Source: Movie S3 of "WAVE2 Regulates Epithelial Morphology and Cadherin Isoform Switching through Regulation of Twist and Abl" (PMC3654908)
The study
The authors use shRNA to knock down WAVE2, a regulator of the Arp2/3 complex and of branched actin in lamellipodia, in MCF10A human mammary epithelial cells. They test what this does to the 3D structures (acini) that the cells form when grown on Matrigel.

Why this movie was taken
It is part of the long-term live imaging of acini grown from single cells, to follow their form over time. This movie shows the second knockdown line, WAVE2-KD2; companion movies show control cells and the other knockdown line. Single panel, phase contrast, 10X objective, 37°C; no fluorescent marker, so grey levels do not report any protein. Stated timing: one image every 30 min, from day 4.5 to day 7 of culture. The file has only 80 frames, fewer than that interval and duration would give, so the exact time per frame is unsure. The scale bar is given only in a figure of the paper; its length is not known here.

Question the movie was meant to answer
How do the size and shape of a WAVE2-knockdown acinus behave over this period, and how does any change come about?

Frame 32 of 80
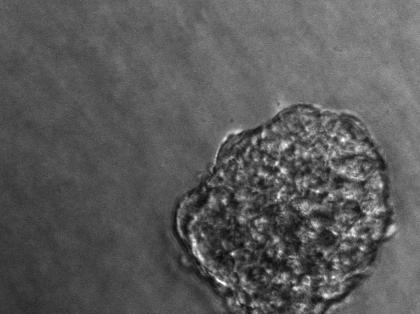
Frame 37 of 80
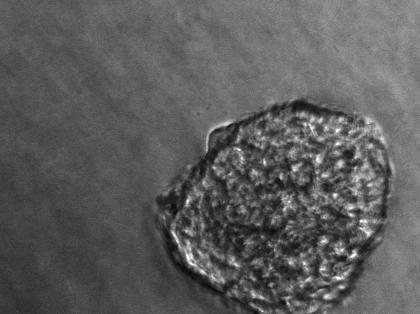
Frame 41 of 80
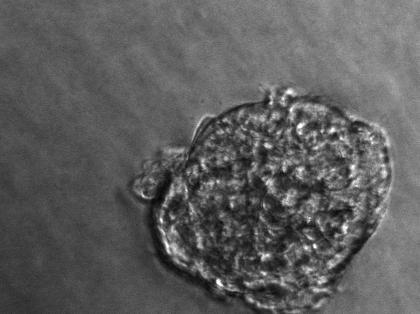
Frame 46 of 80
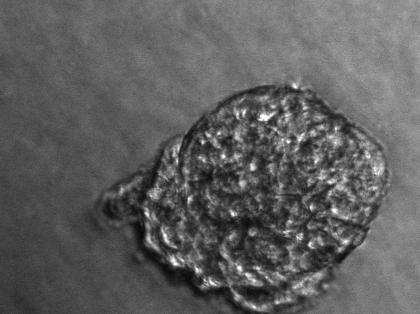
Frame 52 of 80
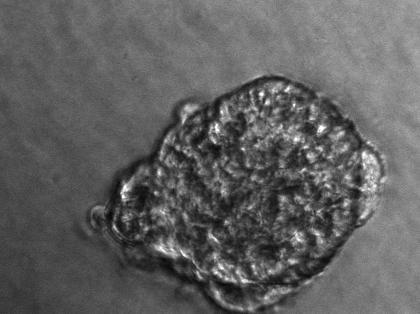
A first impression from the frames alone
One flank site keeps producing projections and finally the lasting bud. Seen: the left flank forms a broad lobe (28-32), corner (34-37), knob (39), cluster (41), finger (46), lobe (50-52), cap (55), granular body (57) and persistent bud (64-80), all at about the same bearing from the main body. Early domes elsewhere flattened without a lasting successor. Inference: the site may be a local memory, such as a weak spot in basement membrane, a softened matrix track or a clone with stronger knockdown. Shape reversals can then recur until enough cells pass through for the projection to persist.

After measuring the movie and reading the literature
One restless outgrowth becomes a lasting bud
In one clump of WAVE2-depleted breast cells, the left-hand bud can be traced back through about 20 frames of constant shape change at one patch of edge, which looks like a single outgrowth that stayed rather than a site that restarts, while the clump's two other lasting buds had no such unbroken history.

The causes proposed for the left-hand bud cannot be tested here: no label shows basement membrane, matrix, knockdown level or single cells. What can be seen is narrower than the original claim. In this one acinus, one patch of edge carries a changing projection until it becomes a lasting bud.

Compared with bud-free edge, that projection stands out in 42 of 43 frames from 38 to 80, against 0 of 25 at the start. The exception is frame 42, where a small cluster is still visible. Successive views show a corner, knob, ball, cluster, finger, crescent, tipped dome, cap and granular bud. That fits one outgrowth that stayed. It does not need a site that remembers and restarts, although the cells cannot be followed individually.

The earlier lobe of frames 28-32 should be dropped. Its peak slides 58 degrees before the knob appears, while left-rim texture barely turns, and the image bottom crops it.

In-plane rotation of the bulk is small, and the method recovers imposed turns. Against this, texture matching is weak early on, the rim deforms unevenly, and rolling out of the plane would go unseen.

The contrast with other sites is mixed. Two more buds last to the end. The upper-left edge never stands out before frame 53, and the upper-right edge stands out in 33-40 but not in 41-57. So 1 of 3 lasting buds has a long unbroken history. Yet the upper left shows a low shoulder by eye in 31-41, smooths in 43-51, then buds at a similar bearing. That is the best hint of reuse in the movie, and it favours the first reader.

In KD1 a corner blunts without budding; two control acini show only ripples. One acinus per knockdown line cannot establish a rule.

The bud's projected area rose 3.6-fold in frames 57-68, or 2.7 to 4.8-fold depending on where the neck is drawn. That is probably faster than division alone, but swelling or entry into focus could contribute. The paper attributes lobules to selective division, while its Discussion allows that invasiveness may help.

Figure 2 shows stills of this bud without its history. Local basement membrane disruption followed by cell exit is known in MCF10A acini, and widening holes are known around cancer spheroids. What remains new is one shape history, of modest interest. Imaging nuclei and laminin in 3D from day 5 would separate division, inflow and a reused gap.

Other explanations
(1) A local memory (weak basement membrane, softened matrix, stronger-knockdown clone) producing separate projections: about 20%. For: stable bearing; near-loss at frame 42; possible reuse at the upper left after a smooth spell in 43-51. Against: on the left, no smooth interval by eye; 2 of 3 lasting buds lack an unbroken history. None of its causes is imaged.
(2) Different 3D sites brought to the left edge by rolling, or by focus change: about 10%. Against: bulk in-plane rotation small. For: out-of-plane turning is not measurable, and rim motion is non-rigid.
(3) Extruded or dying cells stuck at the rim and later overgrown: about 5%. For: round balls at 40 and 70-73. Against: attached and enlarging for 23 frames.
(4) Segmentation or drift artefact: under 2%. Against: plain by eye; later drift at most 4 px per pair.

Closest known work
Nearest opened: PMC8070162 (passages). MCF10A acini move within an intact basement membrane, disrupt it locally, then cells emerge. Same: exit at one local place. Differs: acini on elastic substrates, stiffness or EGF, dissemination rather than a bud, no WAVE2 loss. Left as new: only the shape history before one WAVE2-knockdown bud.
PMC3654908 (source; passages, Figs 1-3): same acinus and final buds, no onset history.
PMC9498339 (passages): basement membrane holes around cancer spheroids widen with time and permit exit beyond a threshold size. Could explain a delay; metastatic cells in collagen.
PMC3944432 (passages): TPA-treated MCF10A acini protrude, with laminin disrupted at bridges; leads to aggregation, not buds.
PMC8394122, PMC10605924 (search abstracts only, not opened): protrusions through basement membrane.

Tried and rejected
Local-deviation segmentation had spikes and a halo; replaced. Excess over a fitted circle, with a 20 px floor, was dropped as proof of persistence because the upper-right corner reached 28 px at frame 36 with no bud; replaced by prominence against bud-free edge. Pieces left after a disc opening undercount the wide lobe (frames 48-50, 68-80). The bud-free level pools correlated frames and is a working threshold, not a significance test. KD1 stripe at 138 deg is a neighbour. Sector motion includes body drift and was not taken as rotation. My first statement that neither other bud had any earlier projection was withdrawn after a check. Growth was not converted to cell number.

